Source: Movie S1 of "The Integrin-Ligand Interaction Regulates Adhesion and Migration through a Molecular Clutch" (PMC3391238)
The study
The authors compare integrin receptors and the substrates they bind, using CHO.B2 cells, a Chinese hamster ovary line with almost no integrin α subunits of its own. Each integrin is put back and the cells are plated on its matching ligand; migration, cell edges and adhesions are then measured.

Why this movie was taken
It is part of the basic comparison of the three integrin-ligand pairs. Three panels, side by side: left, α5-GFP on fibronectin (Fn); centre, α6-GFP on laminin (Ln); right, αL-GFP plus β2-GFP on ICAM-1. The label printed under the centre panel reads "a5", but the caption and text say α6. GFP-integrin is green; paxillin-mCherry, an adhesion marker, is magenta; overlap looks pale or white. TIRF microscopy with a 60X objective, which shows only the part of the cell close to the coverslip. One image every 2 s, 4 min in total (121 frames). No scale bar or clock; panel magnifications may differ.

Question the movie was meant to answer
How do the cell edges, and the integrin and paxillin signals, behave over time on each substrate, and do the three conditions differ?

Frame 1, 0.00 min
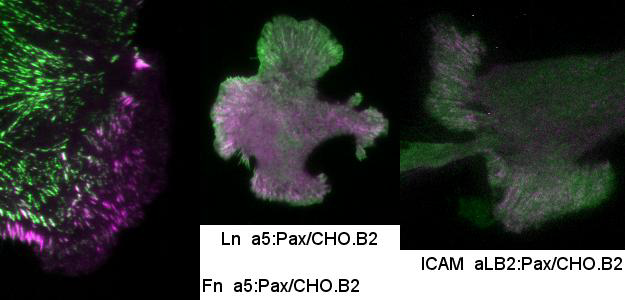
CHO.B2 cells crawl by coupling actin to their substrate through integrins. Each αβ heterodimer binds ligand outside and, via talin and adaptors such as paxillin, the cytoskeleton inside. In migrating cells generally, actin polymerisation pushes the edge out, small adhesions form behind it, and myosin tension matures some while others disassemble. Here the integrin-ligand pair is varied: α5 (with endogenous β1) on fibronectin, α6 (likewise) on laminin, and the leukocyte integrin αLβ2 on ICAM-1. The test is whether each supports the same adhesions and edge dynamics.

The fibronectin cell has already sorted its adhesions. Paxillin dominates short plaques in the outer band, whereas α5 dominates elongated streaks further in, with both together in between. This probably reflects young peripheral adhesions giving way to fibrillar, paxillin-poor ones bound to fibronectin, though a still cannot show that conversion.

The laminin cell spreads several broad lobes, with α6 diffuse across the membrane, fine radial striations, and a thin α6-rich rim beyond the paxillin. The ICAM-1 cell is similar: fan-like lobes with faint mixed streaks and few discrete plaques, so its integrin appears largely unclustered. The lobes look like lamellipodia, but whether they are advancing needs later frames.

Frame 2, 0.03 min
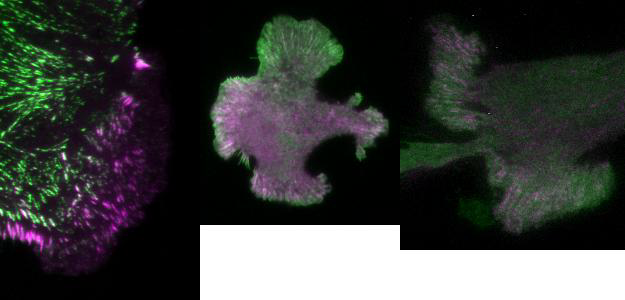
None of the three cells has visibly changed its edge or its adhesions in these 2 s, which fits the pace of the machinery. In migrating cells generally, adhesions assemble and turn over across tens of seconds to minutes, and a lamellipodium advancing a few micrometres per minute would gain only about 0.1 µm here.

On fibronectin, the paxillin plaques and the α5 streaks hold their places. On laminin, the lobes and their α6-rich margins keep the same outline. On ICAM-1, the faint αLβ2 and paxillin texture in the lower lobe differs slightly between frames, but the signal is weak and the change is no larger than noise, so it cannot be read as adhesion turnover. Whether the laminin and ICAM-1 lobes are protruding, and whether fibronectin holds its edge more firmly, remains open.

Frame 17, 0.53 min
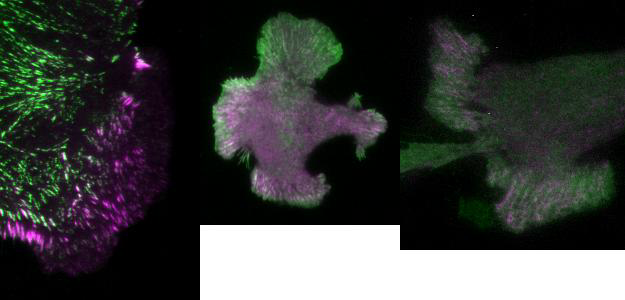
The ICAM-1 cell is running a rearward flow under an almost still edge. In both lobes, oblique streaks carrying αLβ2 and paxillin together slide from the free margin toward the cell body, at roughly a fifth to a quarter of the lobe's depth per minute. Actin is not labelled, but continuous assembly at the margin with retrograde actin flow would produce this, dragging weakly anchored contacts or membrane folds inward. T cells on ICAM-1 also show retrograde actin flow coupled to αLβ2 (PMC5725580). No plaque holds its place in these lobes.

On fibronectin, α5 streaks and paxillin plaques do not slide, as expected of adhesions anchored firmly enough to resist such flow. Only the margin beside the outermost bright plaque has clearly crept outward; the lower margin holds. No α5 has visibly joined the new area, so the proposed maturation sequence remains untested.

On laminin, the lobes behave independently: the uppermost and lowest edges have advanced a little, while the left margin has drawn in slightly beside its persistent thin fibres. The radial striations stay nearly in place, unlike the streaks on ICAM-1.

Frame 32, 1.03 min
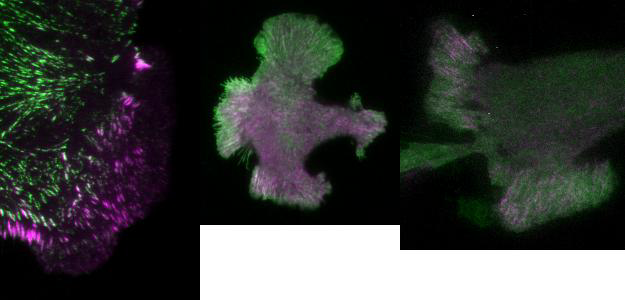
The laminin cell is now withdrawing one lobe while extending others. Its left margin draws in gradually, and the smooth α6-rich rim becomes a fringe of fine spikes, with longer fibres at the lobe's lower corner. Paxillin weakens just behind this margin while α6 stays bright along it. The spikes are probably retraction fibres, membrane still held to laminin by α6β1 as the actin behind them pulls back and paxillin adhesions disassemble; filopodia are less likely because the margin is moving inward. Meanwhile the upper lobe gains a little ground along its top, and the lower lobe's bottom edge also creeps out, so protrusion and withdrawal run together.

On ICAM-1, the coarse oblique streaks travel inward and finer ones take their place nearer the margin, with αLβ2 and paxillin moving together. The edge barely advances, so whatever assembles there is carried back about as fast as it forms; the contacts seem to slip rather than hold.

On fibronectin, the main α5 streaks and paxillin plaques hold their positions and the upper outer margin advances slightly. Its faint paxillin keeps its strength. The α5 streaks dim as a group, by about a fifth since the start, which suggests bleaching rather than adhesion loss.

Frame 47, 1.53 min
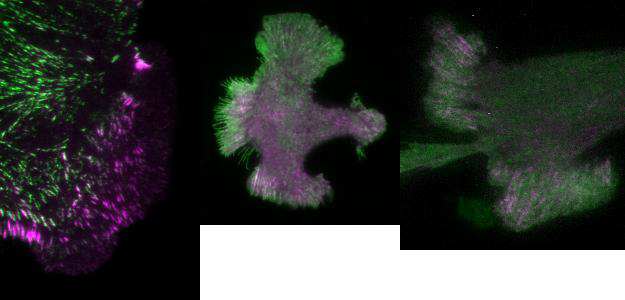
The laminin cell keeps withdrawing its left lobe, now faster, and the fringe looks more clearly like retraction fibres. The spikes lengthen because their tips stay almost in place while the paxillin-rich body behind draws back, leaving a wider border rich in α6 and poor in paxillin. The membrane and its α6β1 probably stay bound to laminin there as actin and paxillin retreat, though membrane left behind without strong adhesion would look similar. Elsewhere the same cell differs by lobe: the lower lobe's left corner edges outward slightly and its margin becomes more finely toothed, while the right lobe's ragged tip rounds off.

On ICAM-1, streaks in both lobes keep sliding inward without large anchored plaques forming. Mixed αLβ2 and paxillin patches strengthen near both ends of the lower lobe, so rearward transport does not prevent local accumulation, although part of the αLβ2 rise is shared by the whole cell and probably reflects focus or illumination.

On fibronectin, plaques and α5 streaks persist without sliding while the upper outer margin creeps on, consistent with firm anchorage behind slow protrusion.

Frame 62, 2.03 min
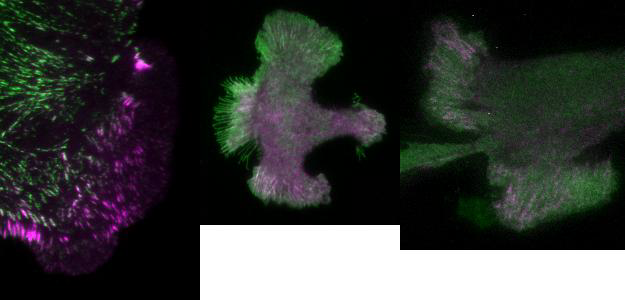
The laminin cell is now shifting its weight away from the left lobe. That lobe's paxillin-rich zone keeps narrowing toward the cell body, leaving longer α6-rich, paxillin-poor spikes with nearly fixed tips, which further supports retraction fibres. The same separation appears at the lower lobe's left corner, where paxillin fades from bright streaks while α6 holds steady. The upper lobe redistributes rather than grows: its top pushes out on one side and draws in toward the other shoulder, keeping about the same area. The lower lobe's bottom edge pauses. Beside the right lobe, a small α6-rich loop breaks into beads without moving, probably membrane left stuck to laminin.

On ICAM-1, the patch at the lower lobe's far corner loses paxillin but keeps its αLβ2, while streaks elsewhere continue inward. Paxillin leaving before αLβ2 argues against a maturing adhesion, and against simple lifting from the coverslip, which should dim both.

On fibronectin, the main plaques and α5 streaks stay anchored while the upper outer margin creeps slightly outward, still without visible α5 clusters.

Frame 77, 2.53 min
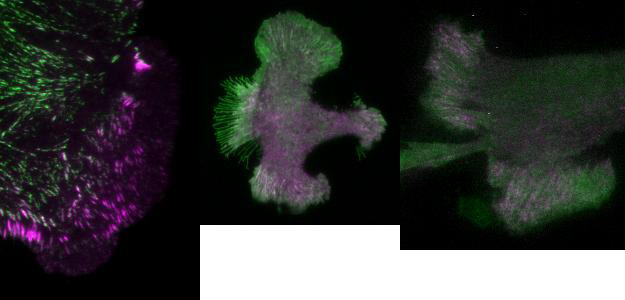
The laminin cell restarts protrusion in its lower lobe, whose bottom edge had been holding still. From early in the interval it pushes a thin, faint fringe out from the bottom margin while its left corner barely moves. Actin assembly has probably resumed locally there; the dim, paxillin-poor fringe suggests new membrane that is not yet firmly attached. The right lobe roughens at its tip and sends a small α6-rich extension toward the beaded remnant beside it. The left lobe still withdraws: its paxillin-rich zone narrows a little more while the α6-rich retraction fibres stay in place.

On ICAM-1, αLβ2 and paxillin streaks keep sliding inward in both lobes and look finer and more evenly spread in the lower one. The outlines move little and no lasting plaques form, so the margin still seems to spend its assembly on rearward flow instead of advance.

On fibronectin, α5 streaks and paxillin plaques hold position while the upper outer margin creeps outward, so slow protrusion continues ahead of stable adhesions.

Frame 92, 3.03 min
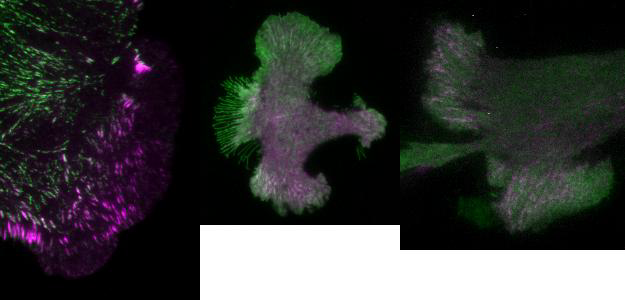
The laminin cell keeps pushing its lower lobe outward, and the protrusion spreads sideways. The fringe gains a little α6 and paxillin, so some of its membrane has probably settled onto laminin, while a second rounded tongue grows beside it and a dark gap remains between the two. The advance therefore comes from neighbouring bursts of actin assembly rather than one smooth front. The left lobe still withdraws: its paxillin-rich zone narrows behind retraction fibres whose tips stay put. The upper lobe keeps its extent, with its radial striations nearly fixed.

On ICAM-1, αLβ2 and paxillin streaks go on moving inward in both lobes, denser and finer in the lower one. With the outlines nearly still, assembly at the margin and rearward transport appear balanced, and no lasting plaque forms.

On fibronectin, the same plaques and α5 streaks remain after a momentary loss of paxillin focus and a small shift of the whole field, so no adhesions were lost then. The upper outer margin creeps forward slightly, still without α5 clusters, and the adhesions behind it do not slide; the outer paxillin plaques are nearly all those present at the start.

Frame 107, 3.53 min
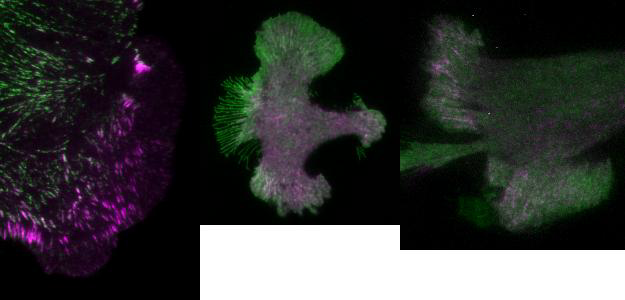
The laminin cell's lower lobe reaches its furthest extent and begins to give ground. A further rounded tongue opens beside the earlier ones at about 3.2 min; the tongues then narrow and separate, and some shorten. Local bursts of actin assembly probably push out membrane that adheres only in places, and the rest is drawn back. The left lobe's withdrawal slows but continues: its paxillin-rich body edges inward while its α6-rich retraction fibres barely change. The fibres and beaded remnant beside the right lobe also stay put, as expected of membrane still stuck to laminin.

On ICAM-1, a mixed αLβ2 and paxillin patch brightens in the upper lobe while streaks in both lobes continue inward under steady outlines. Beside the narrow left process, a small paxillin-rich, αLβ2-poor spot brightens around 3.2 min and dims again before the interval ends. A similar faint spot flickered there earlier, so it is a recurring contact or membrane touching down, not a maturing adhesion.

On fibronectin, α5 streaks and paxillin plaques remain anchored and the outer margin gains little. The α5 streaks have lost about half their brightness since the start and paxillin plaques much less, without losing their pattern, so bleaching is the likelier cause.

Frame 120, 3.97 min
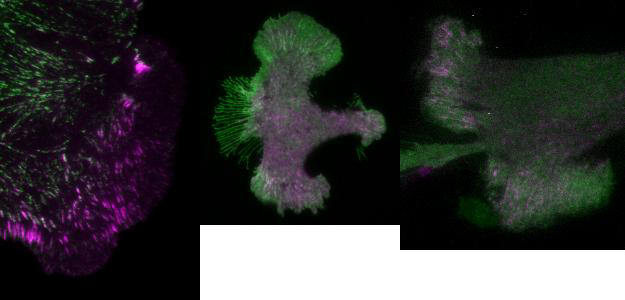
The ICAM-1 cell ends with its rearward flow still running. Streaks of αLβ2 and paxillin slide inward in both lobes, the mixed patch in the upper lobe persists, and paxillin strengthens near that lobe's tip; no fibronectin-like plaques form. The paxillin-rich, αLβ2-poor spot beside the narrow left process brightens again in the same place. It could be a repeated contact or membrane settling into the TIRF layer, and its poverty in αLβ2 argues against integrin clustering.

On laminin, the lower lobe's tongues narrow and partly draw back, so protrusion there remains intermittent. Its left corner loses more paxillin while keeping α6. The left lobe's body still inches inward behind fixed retraction fibres, and the upper lobe does not advance.

On fibronectin, plaques and α5 streaks hold position. Over four minutes, this cell kept stable, sorted adhesions behind a slowly advancing stretch of margin; laminin gave nearly fixed striations with lobe-by-lobe protrusion and withdrawal; ICAM-1 gave streaks flowing rearward under a nearly still edge. This would fit weaker anchorage of the αLβ2 linkage to the substrate, but actin was not imaged. With one cell each, generality remains untested, as does conversion of paxillin plaques into α5 streaks.

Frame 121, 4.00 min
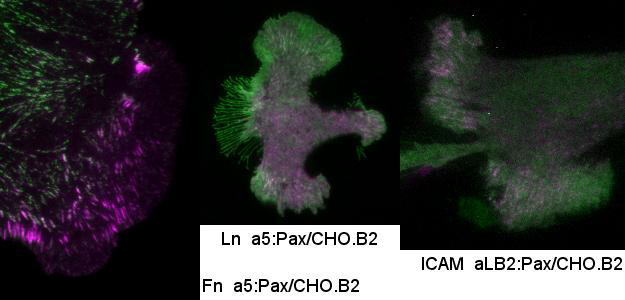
None of the three cells visibly moves its edge or reorganises its adhesions in these last 2 s, as expected for machinery that works over tens of seconds to minutes. On fibronectin, the paxillin plaques and α5 streaks keep their places. On laminin, the α6-rich retraction fibres and the lower lobe's tongues are unchanged.

On ICAM-1, the fine αLβ2 and paxillin texture differs slightly, and the paxillin-rich region beside the narrow left process looks dimmer, but this last image is softer from compression, so neither change can be read as contact turnover; the inward flow is too slow to see in one step. The outlines of both lobes hold.

The movie therefore closes with its contrast intact: anchored, sorted adhesions with α5 on fibronectin; mostly diffuse α6 with nearly fixed striations on laminin; and αLβ2 and paxillin streaks that slid inward throughout on ICAM-1. Different ligand-bound integrins probably couple to paxillin and actin differently, but receptor level or ligand density could also contribute, and these single cells cannot separate them.

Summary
Integrins bind ligand outside the cell and couple through adaptors such as paxillin to actin, so the integrin-ligand pair could shape both adhesions and edge behaviour. On fibronectin, adhesions were sorted from the start: paxillin-dominated plaques peripherally, α5-rich streaks further in. Nearly all held position for 4 min while the upper outer margin crept outward ahead of them, by roughly a tenth of the imaged cell's width; the lower margin held. On laminin, α6 stayed mostly diffuse, striations were nearly fixed and lobes acted independently. The left lobe withdrew from about 0.5 min to the end, fastest between about 1 and 2.5 min, leaving α6-rich, paxillin-poor spikes with nearly fixed tips, probably retraction fibres. The upper lobe gained a little ground, mainly in the first minute. The lower lobe advanced slightly, paused until about 2.2 min, pushed out tongues until about 3.2 min, then partly withdrew them. On ICAM-1, αLβ2 and paxillin streaks slid steadily inward in both lobes, crossing a fifth to a quarter of the lobe's depth per minute while outlines moved little. Stable, fibronectin-like plaques never formed. On fibronectin, α5 lost more than half its brightness and paxillin plaques about a fifth, probably by bleaching.

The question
The movie answers partly. The three cells clearly differ: 0.00 and 4.00 min show discrete, spatially sorted α5 and paxillin adhesions on fibronectin, against mostly diffuse α6 or αLβ2 with fine striations on laminin and ICAM-1. Motion separates them further. Adhesions stayed fixed on fibronectin behind a slowly advancing margin; laminin protruded and withdrew lobe by lobe (1.03, 2.53 and 3.20 min) with little sliding of its striations; ICAM-1 carried its streaks rearward under an almost still edge throughout. This pattern fits firm anchorage on fibronectin and slipping contacts on ICAM-1, but actin was not imaged. The movie does not show that ligand pair causes these differences: there is one cell per condition, expression and ligand density are unknown, and magnifications may differ. Edge speeds therefore cannot be compared, and ICAM-1 contacts cannot be separated from membrane folds.

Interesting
1. ICAM-1 streaks of αLβ2 and paxillin flow rearward together while the edge stays put. Retrograde actin flow could be dragging weakly anchored contacts, or carrying membrane folds. I am confident of the motion, unsure what moves. In T cells on ICAM-1, actin flows rearward at about 17 nm/s, against 71 nm/s on a non-integrin substrate (PMC5725580), and integrin β3 mutated at a putative paxillin-binding site slides inward with actin flow (PMC8007706). Test: image actin and a membrane dye together, with interference reflection microscopy, then vary ICAM-1 density.

2. The retreating laminin lobe leaves α6 behind while paxillin withdraws, and the lower lobe's left corner also loses paxillin before α6. α6 may stay ligand-bound after losing paxillin, or simply remain in stranded membrane. The separation is clear, its cause uncertain. Test: bleach α6 in the fibres to measure its mobility, and image a membrane marker and talin.

3. Fibronectin's advancing margin carries paxillin with little visible α5. Early contacts may hold too little α5 to detect, more so as α5 bleaches, or use another endogenous integrin; faint paxillin could also be cytoplasmic. I am fairly sure of the pattern, unsure of the cause. Test: active-β1 and αv staining, with α5- or αv-blocking antibodies.

